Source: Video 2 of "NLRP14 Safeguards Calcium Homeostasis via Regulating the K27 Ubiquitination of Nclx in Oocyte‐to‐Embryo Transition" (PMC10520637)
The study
The authors knock out Nlrp14, a gene expressed in the oocyte, in mice and examine calcium, mitochondria and early development in eggs and embryos from the knockout females.

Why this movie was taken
It records calcium in metaphase II eggs during parthenogenetic activation (started without sperm, using 10 mM strontium chloride in calcium-free medium). The sources disagree on the contents. The supplement list says mitochondrial calcium in Nlrp14 knockout eggs, for which the paper uses Mt-GCaMP6s, a calcium sensor targeted to mitochondria. The main text cites Videos 1 and 2 for eggs with exchanged spindles; Video 2 would then probably be knockout cytoplasm with a control spindle, with cytoplasmic calcium reported by a dye (Fluo-4 AM or Fluo-8 AM). Either way, green is the calcium signal. Single field of several eggs; the inset at top right is a navigation overview. The printed clock runs from 0 to about 3 h 59.5 min, over 480 frames (about 30 s apart). Scale bar 50, presumably µm.

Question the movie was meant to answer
How does the calcium signal in these eggs behave over time during activation?

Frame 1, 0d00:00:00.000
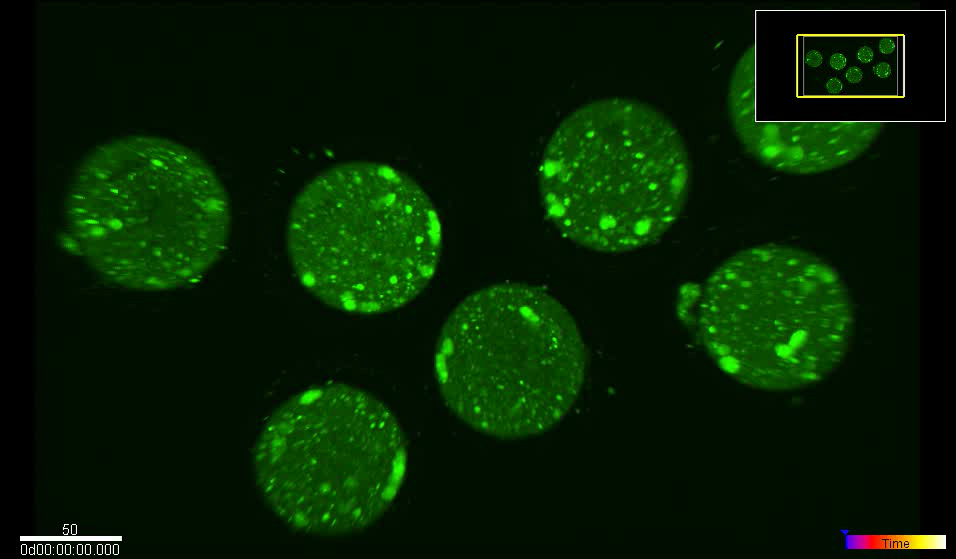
These are mouse eggs, about 75 µm across and prepared as metaphase II eggs, a stage at which they normally wait for fertilization with high CDK1-cyclin B activity and Emi2 restraining the APC/C. Sperm normally breaks this arrest through PLCζ, IP3 and repeated calcium release from the ER. From other work, strontium enters mature mouse eggs mainly through TRPV3, since eggs lacking it fail to oscillate in strontium (PMC5041074), and promotes release through IP3 receptors; SERCA refills the ER, while mitochondria take up calcium and supply ATP. Repeated spikes activate CaMKII, leading to Emi2 destruction and meiotic exit (PMC1794241). The experiment tests how this calcium handling behaves when Nlrp14 is missing, at least from the cytoplasm.

Seven eggs are round and intact, with a dim, fairly even signal through the cytoplasm and no egg conspicuously brighter than the rest, which fits a resting level, though one frame cannot establish baseline. Bright granules and larger bodies, many near the cortex, could be mitochondrial clusters carrying the sensor or, if a dye was used, vesicles that trapped it; their brightness alone need not mean high calcium. Small labelled material beside two eggs is probably first polar body or its remnants. Spindles are not labelled, so the arrest itself is not visible.

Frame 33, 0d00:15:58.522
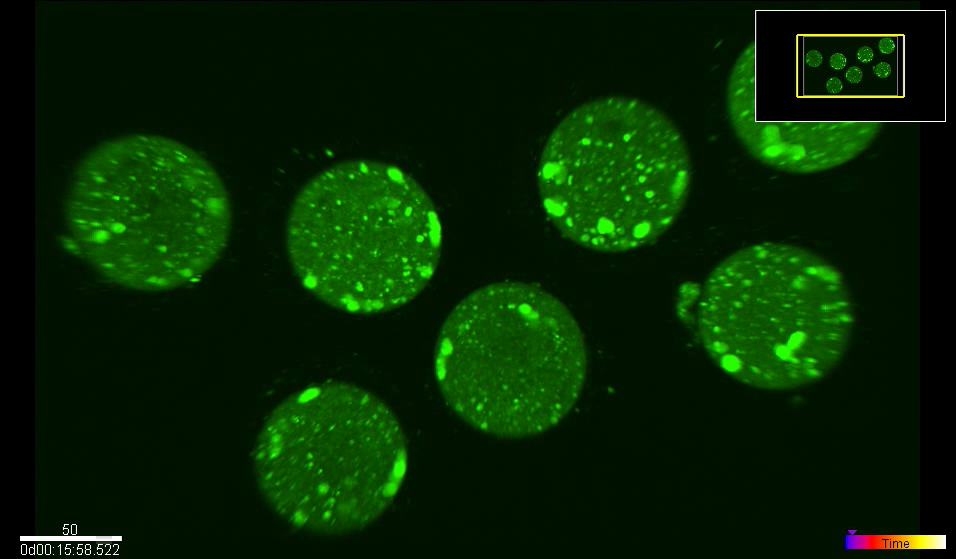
The eggs produce no calcium spike in the first 16 minutes; instead their cytoplasmic signal climbs slowly and together, by about 7-30% depending on the egg. At one reading every 30 seconds, a rise and recovery lasting a minute or more would have shown. In other work, strontium's first transient in mouse eggs starts at once or within about ten minutes and can be long (PMC7846092), and in the companion recording listed as control (Video 1) three of four eggs are already in a spike when filming opens. Release through IP3 receptors is therefore probably weak or absent here. The slow climb could be calcium or strontium building up in the cytoplasm, or the reporter itself changing, and the time of strontium addition is not shown.

The egg beside the partly hidden one keeps its large cortical bodies while small granules shift among them, which is organelle or vesicle movement rather than release. The same egg has a zone about 9 µm across beneath its cortex that excludes label, compact by about 8 minutes. The eggs stay round and no new polar body appears, so there is no visible sign of meiotic exit.

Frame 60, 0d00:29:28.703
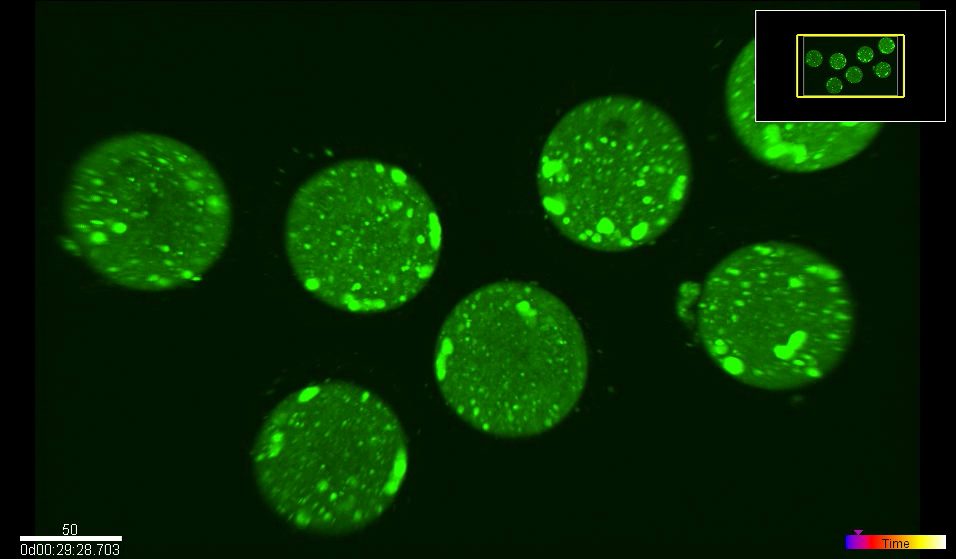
The eggs still produce no spike, but their cytoplasmic signal keeps climbing: at 29 minutes it stands about 17-45% above the start in the six fully visible eggs and about 65% in the exposed part of the seventh. A brief brightening of a few percent at 29 minutes touches the background as well as every egg at once, so it is an illumination flicker, not release. The climb itself is too slow and too smooth for IP3 receptor release, which normally sweeps an egg within seconds. It may be a sustained rise as strontium enters faster than pumps remove it; calcium dyes generally respond to strontium too. Dye redistribution would look similar.

The label-poor zone in the egg beside the partly hidden one holds its place and its size of about 9 µm. It could be a metaphase spindle seen end-on, since spindles exclude mitochondria and vesicles and sit under the cortex, or a vacuole. Pronuclei usually form hours later. The large cortical bodies hold their places while small granules shift, and no second polar body emerges, so meiotic exit remains unproven.

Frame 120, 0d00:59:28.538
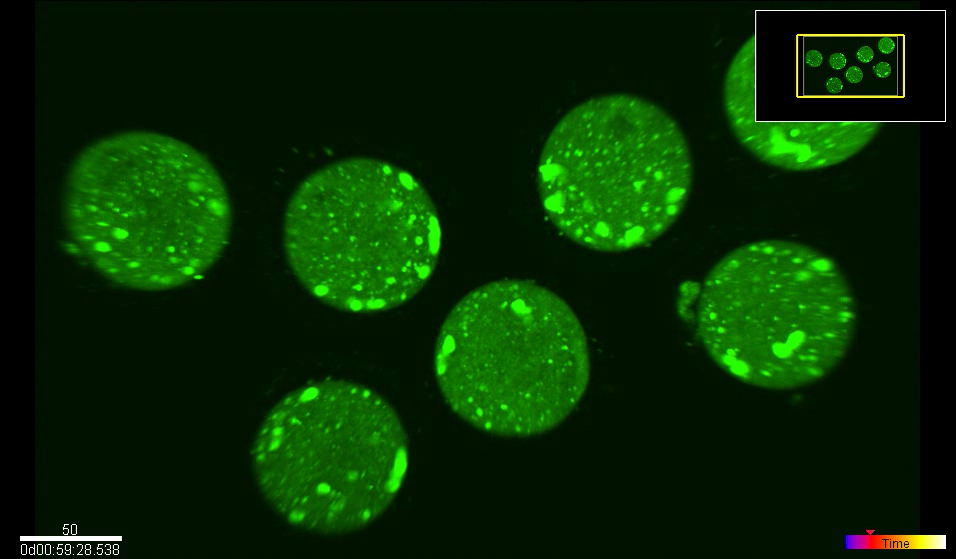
The eggs reach the top of a slow, shared rise within this half hour rather than holding calcium level. The partly hidden egg peaks first, at about 48 minutes, and the central egg, the egg beside the partly hidden one and the egg next to the leftmost peak at about 53-54; by 0:59 cytoplasmic signal is about 30-65% above the start in the fully visible eggs. The polar body material beside one egg changes by only a few percent, so brighter illumination cannot explain the rise. Strontium can cause a sustained calcium increase in mouse eggs, sometimes lasting an hour before oscillations begin (PMC7846092), and this may be a weak form of it; reporter behaviour remains possible. No spikes ride on the rise in any egg.

The organelles or dye-filled vesicles keep shifting slowly. The egg beside the partly hidden one keeps its large cortical bodies near the same places while smaller granules rearrange, and the egg with polar body material at its side gathers a diffuse cortical patch into a more compact body, which suggests clustering.

The label-poor zone persists at roughly 10 µm across, small for a mouse spindle unless viewed end-on. No second polar body has emerged, but one hour may still be early.

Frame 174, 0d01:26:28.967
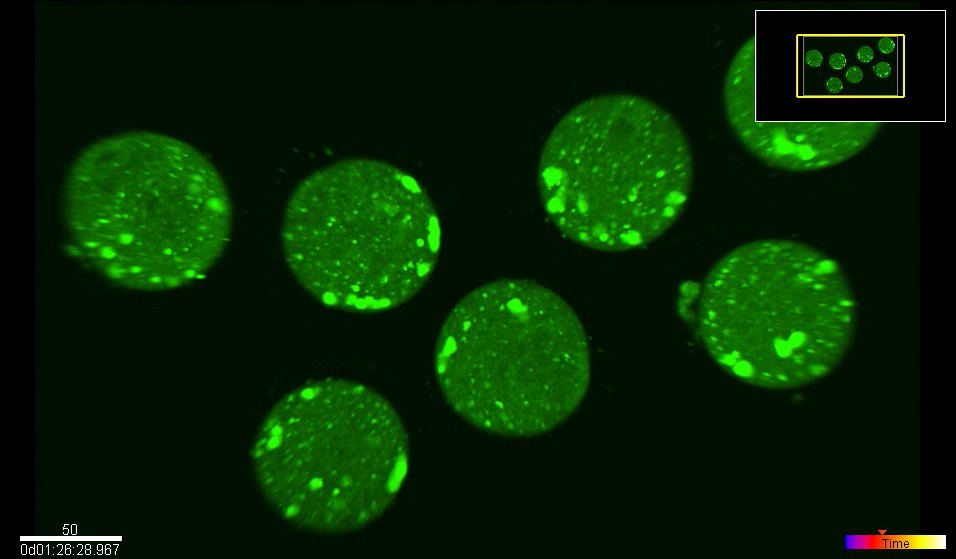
The eggs turn over from rise to fall: the egg with polar body material peaks at about 1:01, the lowest at about 1:11 and the leftmost at about 1:15, while the four that peaked earlier are already declining. At 86 minutes cytoplasmic signal is still about 16-60% above the start. Staggered peaks about half an hour apart suggest each egg follows its own course, as expected if influx, pumping or dye handling differ between cells. Readings every 30 seconds show no spike in any egg, so release through IP3 receptors is weak or absent over this half hour.

The labelled bodies keep rearranging. In the egg next to the leftmost one, a cortical row roughly 20 µm long was already present, and a separate rounded body now moves along the cortex until only a small gap remains, probably by cytoskeletal transport.

The central egg's cortex flattens slightly, by about a micrometre. That could be a local change in cortical tension, but nothing bulges or pinches off. In another study, mouse eggs that oscillated within two hours of strontium all formed second polar bodies (PMC7846092), so none here fits continued arrest, without proving it: a body outside the focal plane would be missed.

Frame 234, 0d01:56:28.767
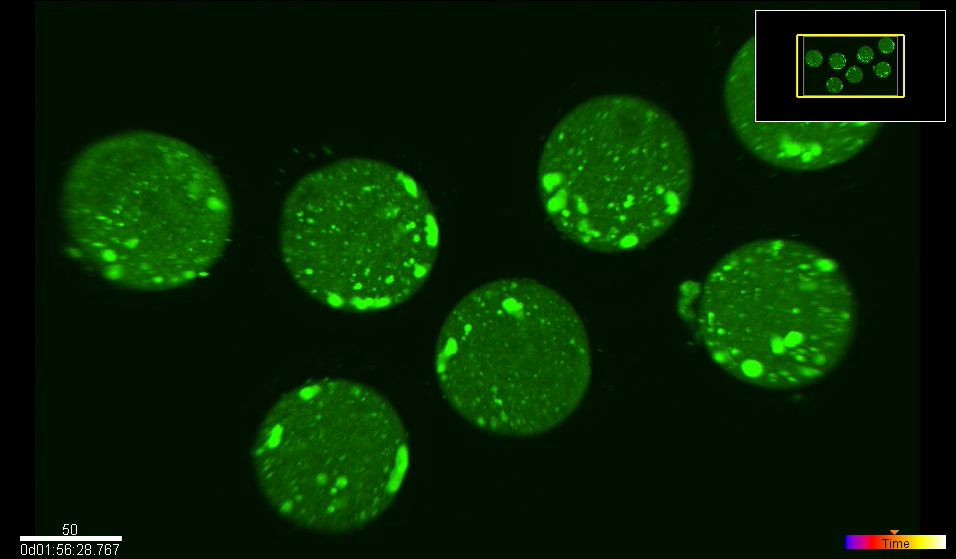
The eggs now all lose cytoplasmic signal smoothly: by 1:56 the egg next to the leftmost is back at its starting level and the others remain about 12-40% above theirs. If the slow rise was calcium or strontium, pumps such as SERCA and PMCA would probably be restoring it; dye leak or bleaching would give a similar decline, and eggs in the companion recording listed as control also dim steadily beneath their spikes. No spike appears in any egg at 30-second sampling.

The labelled bodies both merge and come apart. In the egg with polar body material at its side, irregular cortical pieces draw into one rounded body within about 15 minutes, while the paired body nearby narrows at its junction. An internal body there is sharp at about 1:37 and blurred by 1:42, more like passage through the focal plane than assembly. The large body in the partly hidden egg becomes more lobed. This suggests loosely held clusters of organelles or vesicles, probably rearranged by actin or microtubule transport.

The central egg stays slightly flattened and shows no furrow. The label-poor zone persists beneath the cortex of the egg beside the partly hidden one. No second polar body is visible, which fits continued arrest.

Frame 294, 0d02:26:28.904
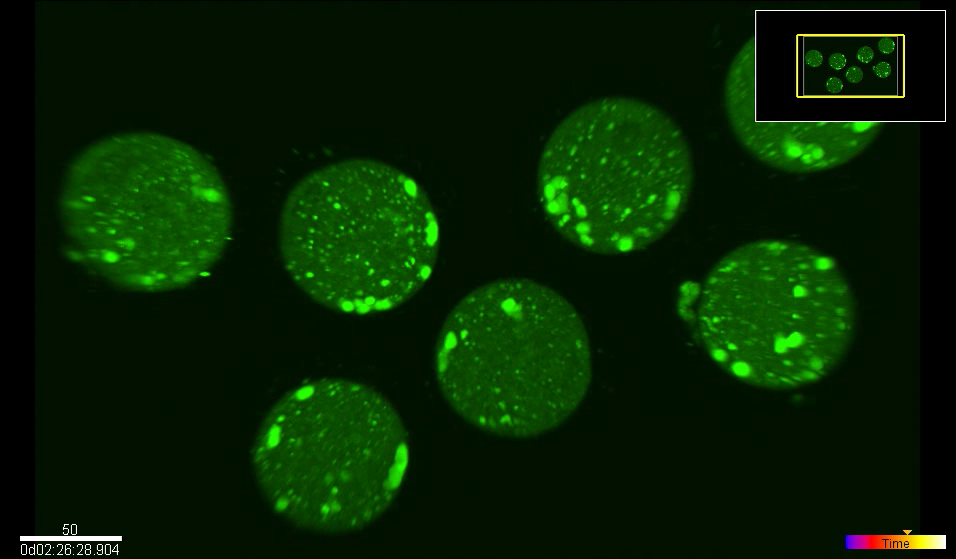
The eggs' cytoplasmic signal keeps falling smoothly and by 2:26 has returned to about its starting level, from slightly below it in the egg next to the leftmost to about 25% above it in the leftmost egg. No egg shows a spike at 30-second sampling, so the decline is a shared slow trend and not recovery from discrete release. Calcium clearance, dye leak and bleaching could each contribute.

Change within the eggs is local. In the egg with polar body material, a faint patch inside the cytoplasm becomes a compact, bright body between about 2:16 and 2:21 and then persists. Organelles may have clustered, or an existing body may have moved into focus; a calcium spike would not stay confined to one spot. Its paired body stays joined. The cortical cluster in the egg beside the partly hidden one loosens into smaller lobes, again fitting loosely held organelles or vesicles. Granule streaking differs with position in the field, so it is probably optical rather than directed transport.

The label-poor zone in that same egg is fainter but still discernible. No second polar body is visible, which fits continued arrest but cannot exclude one outside the focal plane.

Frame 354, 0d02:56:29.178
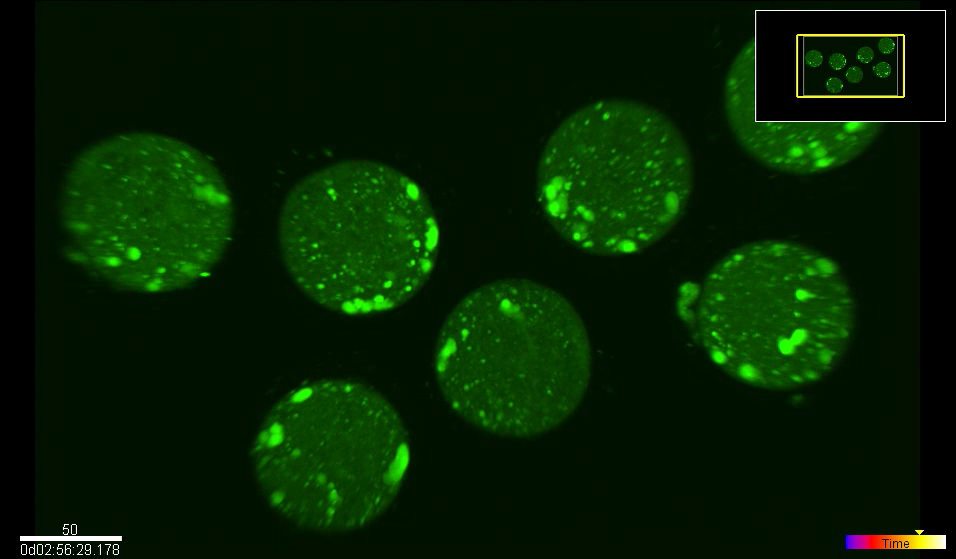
The eggs have now mostly dimmed below where they began: by 2:56 cytoplasmic signal is about 5-25% under the start in all but the leftmost egg, which is still slightly above its own. No egg spikes at 30-second sampling. The eggs stay round and intact, so the earlier slow rise did not end in the overload and lysis that strontium can cause in mouse eggs (PMC7846092); pumps such as SERCA and PMCA may have limited it. If the sensor is mitochondrial, the mitochondria show no repeated calcium loading. Eggs in the companion recording listed as control are still spiking at this time despite similar dimming, so fading of the reporter alone does not explain the silence.

The labelled bodies keep reorganizing slowly. The partly hidden egg's cortical cluster separates into distinct lobes by about 2:41, and a smaller cortical body in the lowest egg becomes lobed. In the egg with polar body material, the paired body stays joined while a cortical body becomes more diffuse, through dispersal or leaving focus.

The label-poor zone is barely discernible by the end, probably from a change in depth. No second polar body or clear pronucleus appears, which fits continued arrest, although pronuclei could still form later.

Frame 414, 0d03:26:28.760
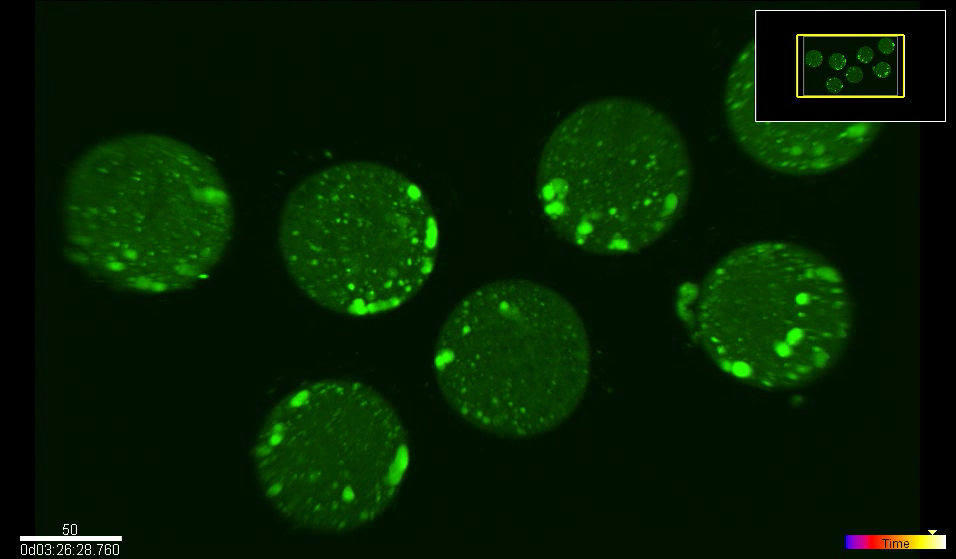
The eggs' cytoplasmic signal drifts down more slowly, to about 69-97% of the start by 3:26, and no egg rises and recovers at 30-second sampling. Strontium has therefore not triggered a late start to oscillation, and the calcium signal gives CaMKII no repeated pulses by which to clear Emi2.

The labelled bodies keep coalescing and splitting. In the central egg, an elongated cortical cluster draws into one compact, rounded body, leaving a smaller one apart. In the egg beside the partly hidden one, scattered pieces near the cortex gather into a single body, and in the lowest egg, scattered internal granules do much the same while a cortical cluster breaks up. The paired body in the egg with polar body material narrows again at its junction, though movement in depth could contribute. Slow cytoskeletal transport and loose adhesion between organelles or vesicles probably explain this better than calcium release.

No second polar body or clear pronucleus appears. Because parthenogenetic pronuclei typically form several hours after activation, the missing polar body is the more useful sign of continued arrest. It is weak, however: in the companion recording listed as control, only one of four spiking eggs shows a probable new polar body by this time.

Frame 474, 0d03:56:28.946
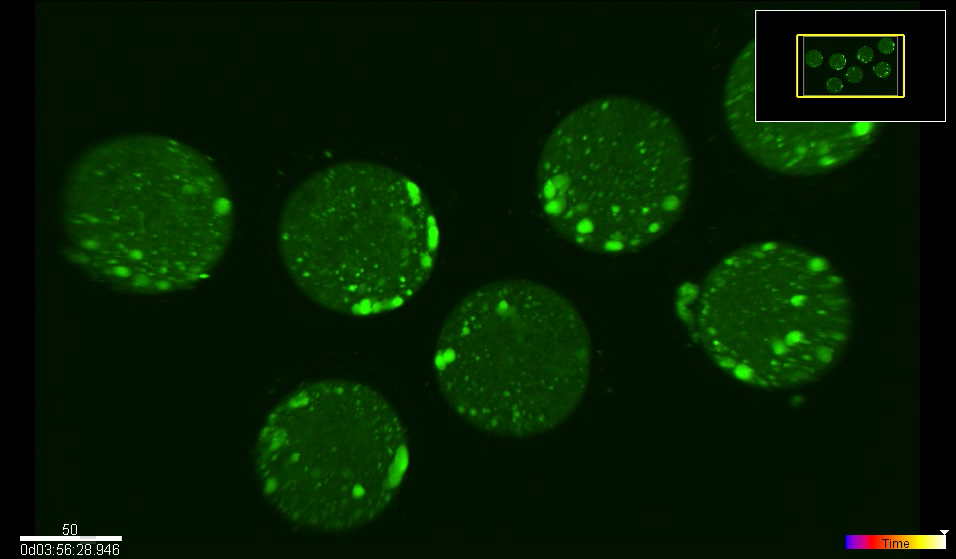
The eggs approach four hours without one egg-wide calcium spike, and their cytoplasmic signal settles at about 60-90% of the start. A weak or absent oscillatory response to strontium is now well supported: in the companion recording listed as control, each of four eggs spikes eleven times or more over the same span, still doing so in the last hour. If Video 2 pairs knockout cytoplasm with a control spindle, the defect would lie in the cytoplasm, perhaps in strontium entry, ER stores, ATP supply or IP3 receptor release. In other work, eggs low in ATP fail to respond to strontium (PMC7846092), which would suit a mitochondrial fault, but this movie cannot separate these.

The labelled bodies keep reorganizing in different directions. The partly hidden egg's cortical cluster becomes compact, as does a diffuse cortical patch in the egg with polar body material, whose internal bodies fade. The central egg's rounded body becomes two-lobed, and the lowest egg's cortical cluster disperses. Such mixed changes fit organelle rearrangement or movement in depth, not a shared calcium signal.

All seven eggs remain round, with no visible second polar body or clear pronucleus, consistent with continued arrest.

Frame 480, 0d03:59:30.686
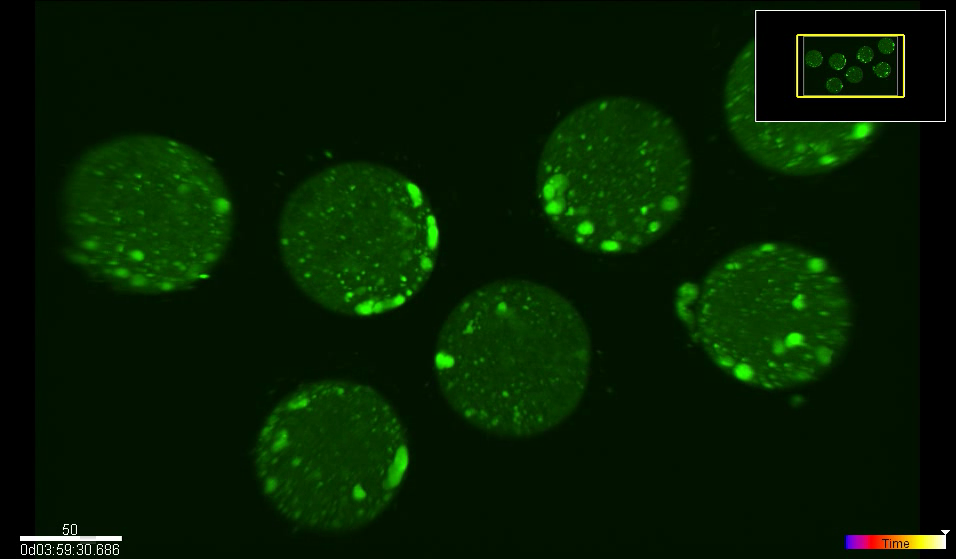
The eggs end the recording at an unchanged signal level: no cytoplasm rises and recovers in these last three minutes. This short stretch adds little alone, since eggs in the companion recording listed as control can rest longer than this between spikes, but it completes four hours of 30-second readings without one egg-wide spike in any of the seven. Strontium has probably failed to start regenerative release through IP3 receptors in these eggs, although calcium changes too small for the reporter cannot be excluded.

The central egg's two-lobed cortical body turns and draws together within about a minute, its lobes still just discernible, so its changing outline is probably partly rotation. Nearby granules gather into a small irregular cluster by about 3:58:30. Both fit loosely joined organelles or vesicles being moved by the cytoskeleton without a calcium spike.

No second polar body or clear pronucleus appears, so continued arrest remains likely but not directly shown.

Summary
A metaphase II egg waits in arrest until calcium released through IP3 receptors activates CaMKII, which leads to Emi2 destruction and meiotic exit. In other work, strontium triggers this release repeatedly, while SERCA refills the ER and mitochondria take up calcium. None of the seven eggs here spikes at any of the 30-second readings over four hours. What they share is one slow rise and fall: cytoplasmic signal climbs about 30-70% in the six fully visible eggs (nearly doubling in the exposed part of the seventh), peaks between about 0:48 and 1:15 depending on the egg, passes its starting level in most eggs between 2:00 and 2:45, and ends at about 60-85% of it.

Within the eggs, labelled bodies, perhaps organelle clusters or dye-filled vesicles, slowly merge, separate and shift. All seven eggs remain intact, with no visible second polar body or clear pronucleus, consistent with continued arrest, though the chromosomes are unlabelled.

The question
The movie answers this: calcium does not oscillate in these eggs, and the signal makes a single slow excursion lasting over two hours. In the companion recording listed as control (Video 1), each of four eggs gives 11-15 rises of roughly 10-50%, lasting a few minutes, on a baseline that only declines. If both movies used the same reporter, it can follow strontium spikes even when dimmed, so an insensitive reporter is unlikely to explain the silence. The compartment remains uncertain because the sources disagree: mitochondrial sensor or cytoplasmic dye. Poor strontium entry, empty stores, low ATP and weak IP3 receptor release cannot be separated. Nlrp14 loss is a reasonable suspect but not proven: eggs in the other knockout recordings (Videos 4 and 13) do show individual rises, so knockout eggs are not always silent.

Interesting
1. The eggs share a slow rise and fall in cytoplasmic signal, each peaking at its own time. Polar body material beside one egg changes by less than 10%, and control eggs only dim, so neither illumination nor bleaching explains the rise. Strontium may accumulate and then be pumped out, or calcium may stay raised without spiking, as strontium sometimes causes (PMC7846092); dye redistribution is possible. I am confident of the rise, not its cause. A ratiometric dye, with and without strontium, would test it.

2. Labelled material gathers at the cortex: in the egg next to the leftmost one, a row about 20 µm long is present by 0:30, and a further body closes on it by 1:26 and joins it by about 2:10. Organelles may be clustering abnormally, or dye-filled vesicles may be aggregating. The gathering is clear; its identity is not. Mitochondrial, ER and lysosomal markers, with actin or microtubule inhibitors and wild-type eggs, would separate these.

3. The egg beside the partly hidden one has a subcortical zone poor in label, about 9-10 µm across, clear from about 8 minutes, present through the first two hours and nearly lost by three. It could be a spindle seen end-on or a vacuole; confidence is low. DNA and tubulin staining in the same egg would decide and show whether arrest persists. The missing second polar body alone is weak evidence of arrest, because only one of the four spiking control eggs shows a probable one.

